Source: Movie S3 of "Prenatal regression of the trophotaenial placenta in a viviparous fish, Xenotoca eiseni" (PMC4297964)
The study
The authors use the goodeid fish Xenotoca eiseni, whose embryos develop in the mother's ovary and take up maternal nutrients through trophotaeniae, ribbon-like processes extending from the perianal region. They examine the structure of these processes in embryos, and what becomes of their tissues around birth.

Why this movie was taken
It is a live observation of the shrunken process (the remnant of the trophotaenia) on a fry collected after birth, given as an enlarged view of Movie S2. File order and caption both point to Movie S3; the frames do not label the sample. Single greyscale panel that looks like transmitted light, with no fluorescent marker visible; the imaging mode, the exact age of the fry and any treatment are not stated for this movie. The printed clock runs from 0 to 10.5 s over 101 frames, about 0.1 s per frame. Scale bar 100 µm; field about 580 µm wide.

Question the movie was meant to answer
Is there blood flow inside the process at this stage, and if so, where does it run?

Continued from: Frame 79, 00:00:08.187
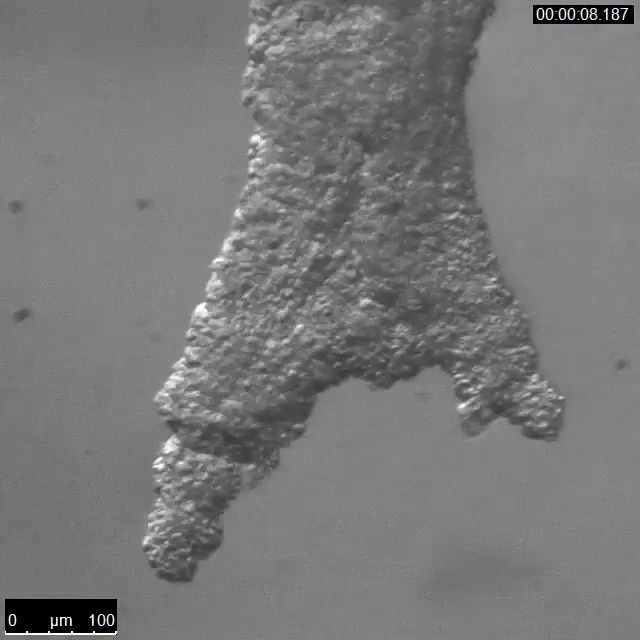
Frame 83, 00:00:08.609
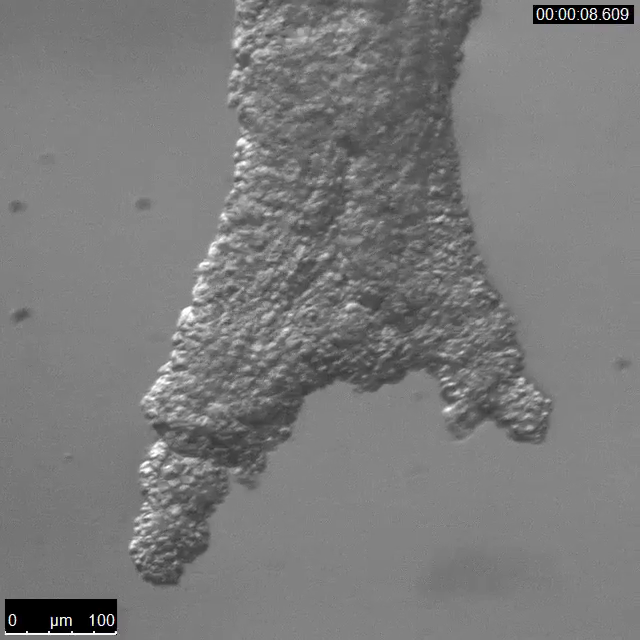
The stroke ends and the process rebounds. It coasts another 4 to 6 µm in the first 0.1 s, then trunk and stubs move back together toward the side of the earlier pull, by about 5 to 6 µm per 0.1 s, roughly 16 µm in all. This slow return with little rotation fits elastic recoil after overshoot, though the fry may be starting another gentle bend.

A faint particle some 60 µm beside the longer stub overshoots and returns almost in step with it, while those on the dish stay still. The fluid is therefore probably moving too, so drag may contribute. The lobe beside the pinch passes over one of the fixed dish particles, which looks for a moment like a tag on its tip; the lobe itself keeps its shape.

Blood is still circulating straight after the fast stroke. As the tissue slows, the same inflow track, looping branches and return track reappear, and grains in the inflow branch move distally at about 110 µm/s. The swing has therefore not shut these vessels.

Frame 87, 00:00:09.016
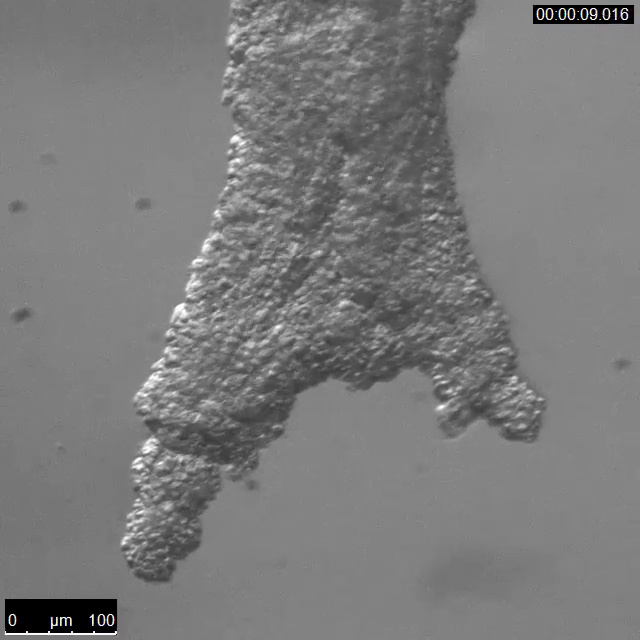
The process keeps easing back, and its circulation carries on. Trunk and stubs drift about 6 to 7 µm sideways over 0.4 s and the stubs slide roughly 1 to 3 µm toward the trunk, slower than the preceding rebound. That fits elastic recoil dying away, though a gentle bend by the fry could also do this. The lobe beside the pinch draws clear of the fixed particle it had covered, so a gap opens between them without any tissue being shed.

During this slow drift the ring-shaped epithelial bump stays recognisable while grains shift along the vessels beneath. In the branches at the longer stub's base they move distally at about 70 to 125 µm/s. The return track up the trunk is active as well, though its speed is not resolved here, and the shorter stub remains without visible flow.

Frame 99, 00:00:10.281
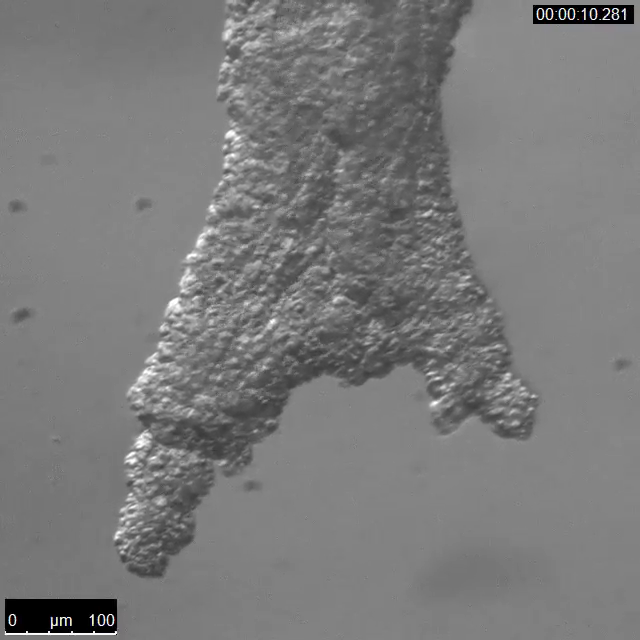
Blood runs through the core while the process settles into its gentlest sway since the large swing, probably as the fry rests between efforts. The furrow and ring-shaped epithelial bump hold their form, but grains keep moving along fixed tracks. They travel distally in the inflow branches at about 100 to 150 µm/s, and the return vessel up the trunk stays active. The loops again turn short of the pinch, and neither the shorter stub nor the longer stub's tip shows comparable change. With sway this small and the surrounding epithelium steady, noise or focus cannot account for so confined a pattern.

The tip leans about 3 µm sideways, lingers there, returns by about 9.9 s, then moves 5 to 7 µm the same way, while easing a few micrometres toward the trunk. A faint particle beside the longer stub also drifts that way, so fluid motion may contribute. The intact lobe moves farther from the fixed dish particle.

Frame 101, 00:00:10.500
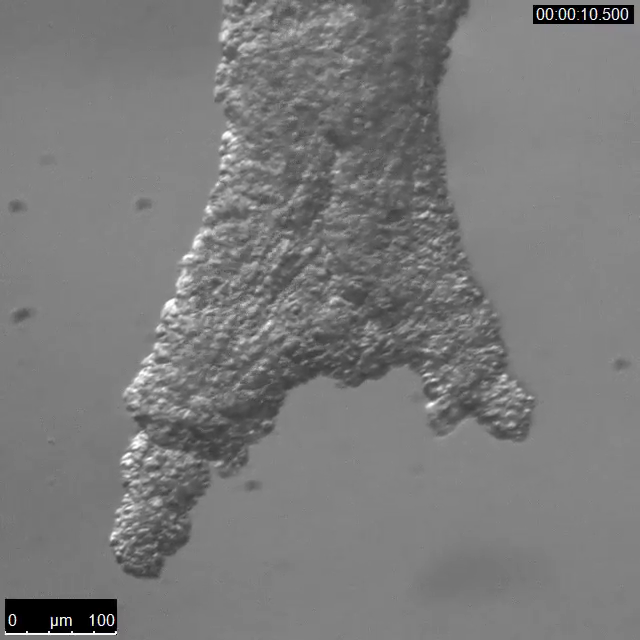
The process continues the sideways lean it had begun, with trunk and stubs moving another 3 to 4 µm in two similar steps. The faint particle beside the longer stub travels the same way, so surrounding fluid takes part; a gentle bend of the fry could move both, but drag on the tissue cannot be excluded. The lobe beside the pinch draws farther from the fixed particle with its outline intact.

Blood is still flowing as the movie ends. Grains in the branches at the longer stub's base move distally at about 135 µm/s, along the same tracks as at the start, and the return track up the trunk remains active. The circuit has kept its course through strong swings: down the longer-stub side of the trunk, around small loops short of the pinch, and back nearer the shorter stub. No flow has been resolved in the shorter stub or beyond the pinch, though very slow or deep vessels could escape notice.

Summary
The trophotaenia is an embryonic feeding ribbon: in other work, gut-like epithelium takes up maternal nutrients by endocytosis over a core with vessels (PMC8278012). After birth that supply has ended. The field shows the forked far end of a regressed process that, in Movie S2, runs on for more than 1.5 mm. Its cobbled epithelium fits regression but does not prove cell death. Blood circulates through its core in every interval that can be read. From 0 to about 6.4 s the tip swayed by several micrometres, mostly as one piece. From about 6.6 to 7.7 s it was drawn sideways and inward, probably by the fry bending. It eased until 7.97 s, then swung back by roughly 100 µm at the longer stub's tip by 8.19 s, peaking near 600 µm/s. It rebounded until about 9 s and swayed gently to 10.5 s, ending about 30 µm to the pull side of its start. A faint free particle moved nearly in step with the tissue for much of the time, so fluid motion may have contributed. The epithelium stayed coherent, with no shedding seen.

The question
Yes: blood flows in the process, and it makes a U-turn. With the sway removed, cell-sized grains move along fixed tracks while the surrounding epithelium stays still. Inflow runs distally in a track about 20 µm wide on the longer-stub side of the trunk, at roughly 165 to 180 µm/s. It divides near that stub's base into branches and small loops, where grains move distally at about 120 µm/s on average. The loops turn back 30 to 45 µm short of the pinch. A return vessel follows the lower part of the furrow, then runs up the trunk nearer the shorter stub, carrying grains toward the fry at about 180 to 220 µm/s. The distal direction of inflow is firm. The return direction is well supported in the first 6.7 s and less clear later. Frame-to-frame change along the vessels is three to five times that in the shorter stub and beyond the pinch, where no flow is resolved; very slow or deep vessels could be missed. The tracks persist through the pull. Only about 8.0 to 8.2 s, when the tissue is blurred, is unreadable. The grains are probably red cells, judged by size and movement, not by a label, and the sampling is too coarse to show a heartbeat pulse.

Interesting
First, the circuit ends before the tissue does: the loops turn short of the pinch, and the shorter stub shows no flow. Perfusion may retreat before the ends are lost, or these ends may never have carried vessels. My confidence is moderate for the pattern and low for the cause. Daily imaging of one fry with a vessel dye or endothelial stain, plus caspase-3 labelling, would test whether unperfused ends die first.

Second, flow survived the fastest swing, near 8.1 s: the same tracks were active within about half a second. Vessel walls and matrix may therefore stay sound while the organ shrinks. I am confident of the persistence, but not of its cause. Junction and basement-membrane staining across days after birth would help.

Third, the pull took about a second, but most of the return took 0.2 s. This suggests active body movement or sudden release of tension, with moderate confidence. Filming the whole fry alongside the process, with and without anaesthesia, would separate muscle from fluid. A faster frame rate would also let single red cells and any pulse be followed.

